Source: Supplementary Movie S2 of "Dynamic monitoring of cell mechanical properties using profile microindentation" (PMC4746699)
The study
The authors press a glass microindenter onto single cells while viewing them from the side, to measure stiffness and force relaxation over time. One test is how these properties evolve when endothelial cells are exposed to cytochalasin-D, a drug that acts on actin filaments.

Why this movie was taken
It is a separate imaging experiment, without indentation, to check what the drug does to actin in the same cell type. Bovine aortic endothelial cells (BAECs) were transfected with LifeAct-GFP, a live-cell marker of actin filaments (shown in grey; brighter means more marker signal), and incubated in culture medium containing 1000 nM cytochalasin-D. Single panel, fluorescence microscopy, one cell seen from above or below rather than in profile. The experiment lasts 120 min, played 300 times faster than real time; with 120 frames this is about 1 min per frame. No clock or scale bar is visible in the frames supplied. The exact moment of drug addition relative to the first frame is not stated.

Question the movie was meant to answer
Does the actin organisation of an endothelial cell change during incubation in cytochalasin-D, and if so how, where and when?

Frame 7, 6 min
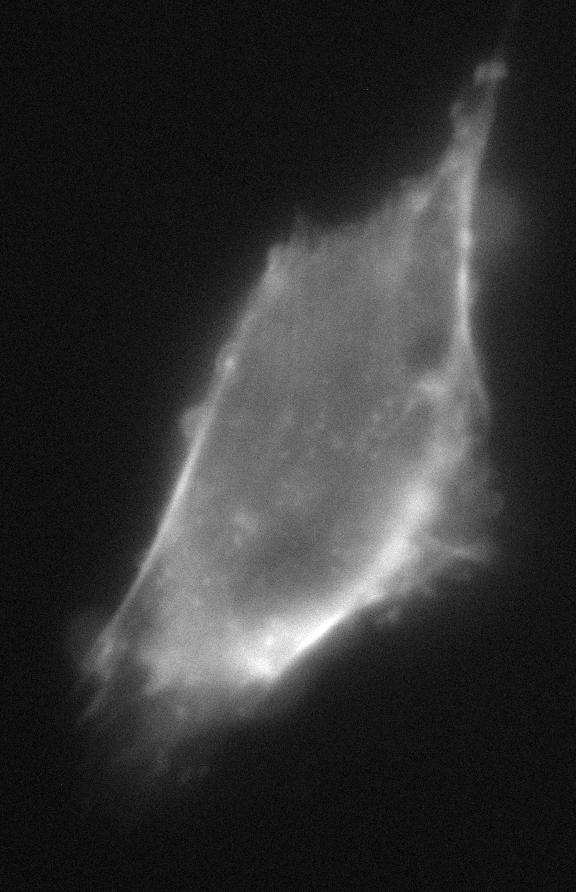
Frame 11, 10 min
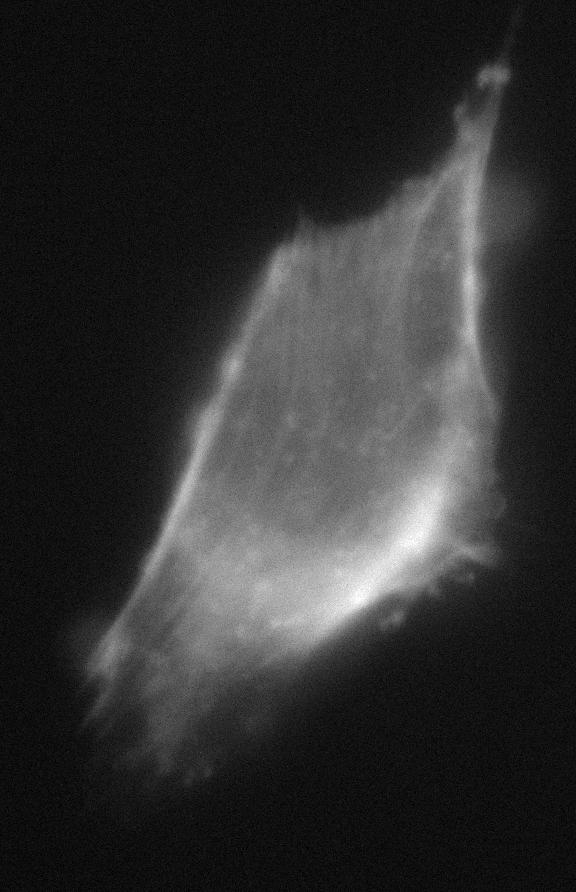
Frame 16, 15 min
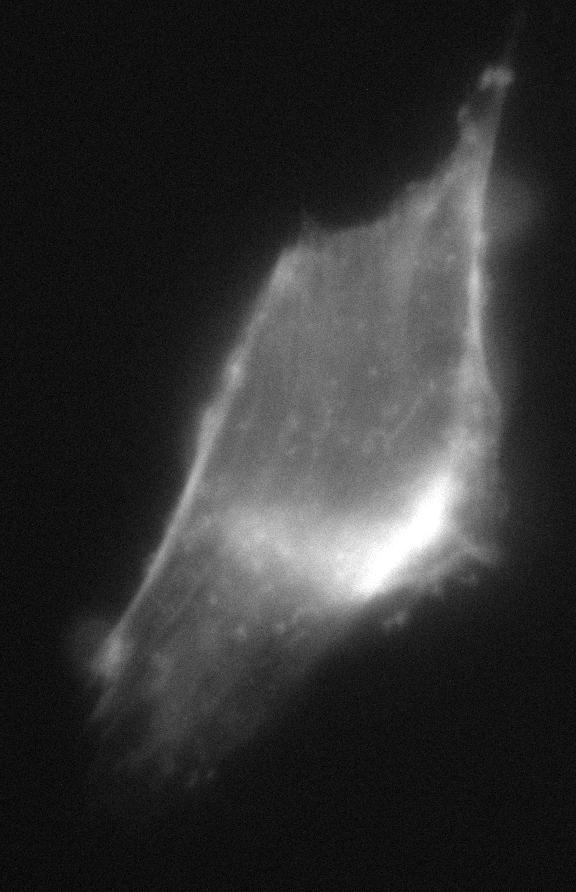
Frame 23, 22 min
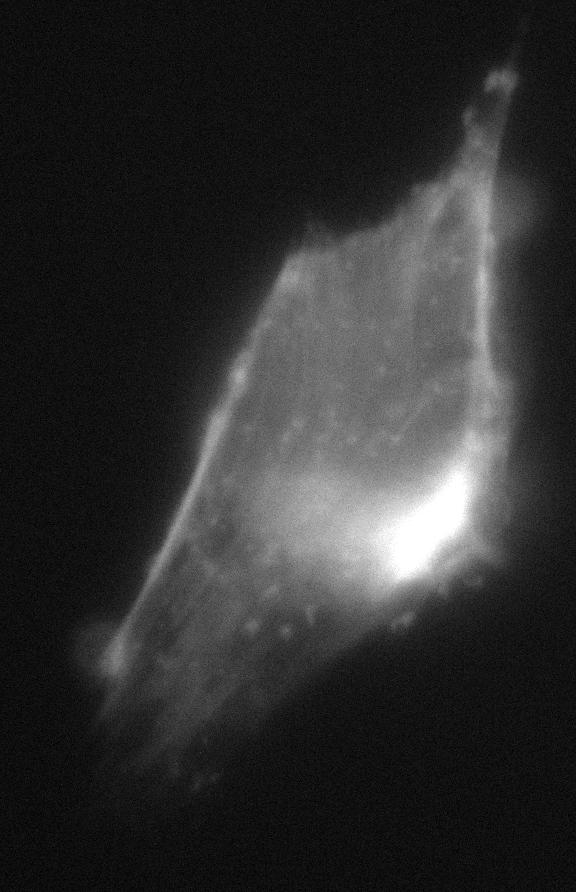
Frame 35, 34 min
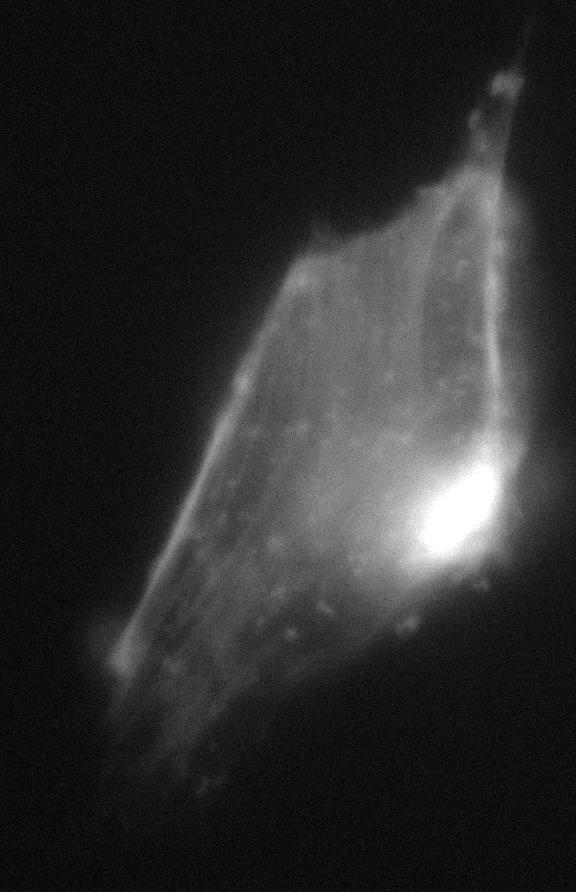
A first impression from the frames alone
Thick actin cortex slides over a thin adhered layer that does not follow it. Seen: the dense border shortens into a mound on one flank while the outer fringe and many puncta keep their places, and aligned fine fibres are exposed behind it. Known: whole-edge retraction normally carries the attached margin with it or leaves only retraction fibres. Inference: the upper contractile cortex and the substrate-side actin are mechanically separable here, and the linkage between them fails before the adhesions do. Loss of filament renewal under cytochalasin-D could cause this, but ordinary contraction is not excluded.

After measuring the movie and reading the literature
Thick cell edge slides past an anchored spot
In one blood-vessel cell filmed in an actin drug, the thick bright part of one end gathered into a lump within about half an hour and left a thin, fading sheet behind, and one clearly trackable spot held still while the thick material slid across it.

The claim that a whole adhered layer stays put was tested and not established. Of round puncta found at the start and later passed by the bright band, 1 of 11 could be shown to hold its place; of those found afterwards, 2 of 17; placebo points gave 3 of 300. The test also fails on most of the dim fringe (3 of 65), so it is insensitive rather than proof of movement, though a few puncta do shift. Tests of height, adhesion, myosin and drug cause need stacks, markers, vehicle and pre-drug frames, none of which exist here.

What is seen, in one cell, is still striking. After a rigid drift of about 23 and 16 px is removed, the dense LifeAct border at the lower end travels about 240 px between frames 1 and 35, fast from the first frame and slowing to a plateau. Early texture in the band moves at about 10 px/min near its free end and little on the right flank, as in compaction; later matches are less reliable. Signal leaves the lower left and builds up on the right, with the whole image down about 12%. Movement, more than depolymerisation, describes this phase, although the thin sheet also dims by half.

The best evidence for separate motion is one spot, visible before, during and after the band passes. It stays within 1 px in 9 of 9 sampled frames, while coarse texture over it moves more than 20 px in two minutes, twice. The same reading is near zero late in the film and on the right fringe. A spot near the outer end also holds from frame 5 to 35, but is not matched at frames 1 or 51.

So thick material moved past at least one anchored structure. Whether it slid above a lower layer, or one network slipped past fixed points, cannot be told in widefield, where brightness includes thickness. That the drug caused it is a reasonable guess, no more. The other actin film shows two dense patches fading with the outline kept, without a travelling mound, at 5-min spacing.

The paper reports depolymerisation and bead-like aggregates, illustrated with that other cell, and its drug figure plots mechanics only. The nearest opened paper describes actin receding under cytochalasin D from a fringe left without filaments, in coelomocytes. What remains here is an endothelial example with one well-tracked fixed spot. I rate it partly confirmed, of a known kind, and of modest interest.

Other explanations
1. Ordinary retraction of the thick cell body, unrelated to the drug, LifeAct brightness reporting thickness. For: widefield, rounded mound, signal redistributed, no control. Against: nothing decisive; P1 and P4 only show that the margin is left behind. Probability 0.35.
2. One network at a single height slipping past fixed adhesions, instead of two layers. For: no stacks, and only P1 and P4 hold in the path. Against: nothing in the film. As the geometry, probability 0.4.
3. Mound and most puncta moving together, P1 being an exception. For: (227,619) and (128,699) are displaced, only 1 of 11 and 2 of 17 held. Against: the count fails equally on the fringe (3 of 65), so it cannot show movement; the outer puncta P4 and P6 stay. Probability 0.15.
4. Border depolymerises rather than moves. For: sheet and total signal fall. Against: early texture flow and right-side gain of about 2 against 3 units lost. As main cause 0.07.
5. Drift, focus or display artefact. For: focus break near frames 8-9. Against: drift is subtracted and ten times smaller than the front shift, and the trend lasts 35 min. Probability 0.03.

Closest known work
Nearest opened: PMC5299216 (passages). Its introduction describes sea urchin coelomocytes in which cytochalasin D slowed retrograde flow and left a cell fringe devoid of actin filaments, and explains slip between actin and adhesions. Same: actin recedes, margin stays. Differs: other cell type; here the sheet still carries LifeAct fibres and spots and the receding part ends as one mound. What is left as new: one endothelial example, with one well-tracked fixed spot under moving material.
PMC4847871 (passages): cytochalasin B turns cortex and stress fibres into patches with adhesion proteins; no sliding found in the passages read.
PMC3705140 (passages): LifeAct growth-cone collapse with contraction or attached retraction fibres; not this drug response.
PMC3281045 (passages): cytochalasin D caps filament ends; cites Forscher and Smith 1988.
PMC8745078 (passages): endothelial cells soften in cytochalasin D; no such event in the passages read.
From memory, unopened, leads only: Forscher and Smith 1988, Verkhovsky 1997, Cai 2010.

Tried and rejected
Tracking with updated templates accepted empty background (for example 360,843), so those tracks are not evidence. A first batch failed for memory. Two population tests of fixed puncta did not support a general claim. Low edge thresholds fell to zero and could not place the faint outer edge. Punctum and front widths cannot decide height. No micrometre speeds, as the film has no scale.

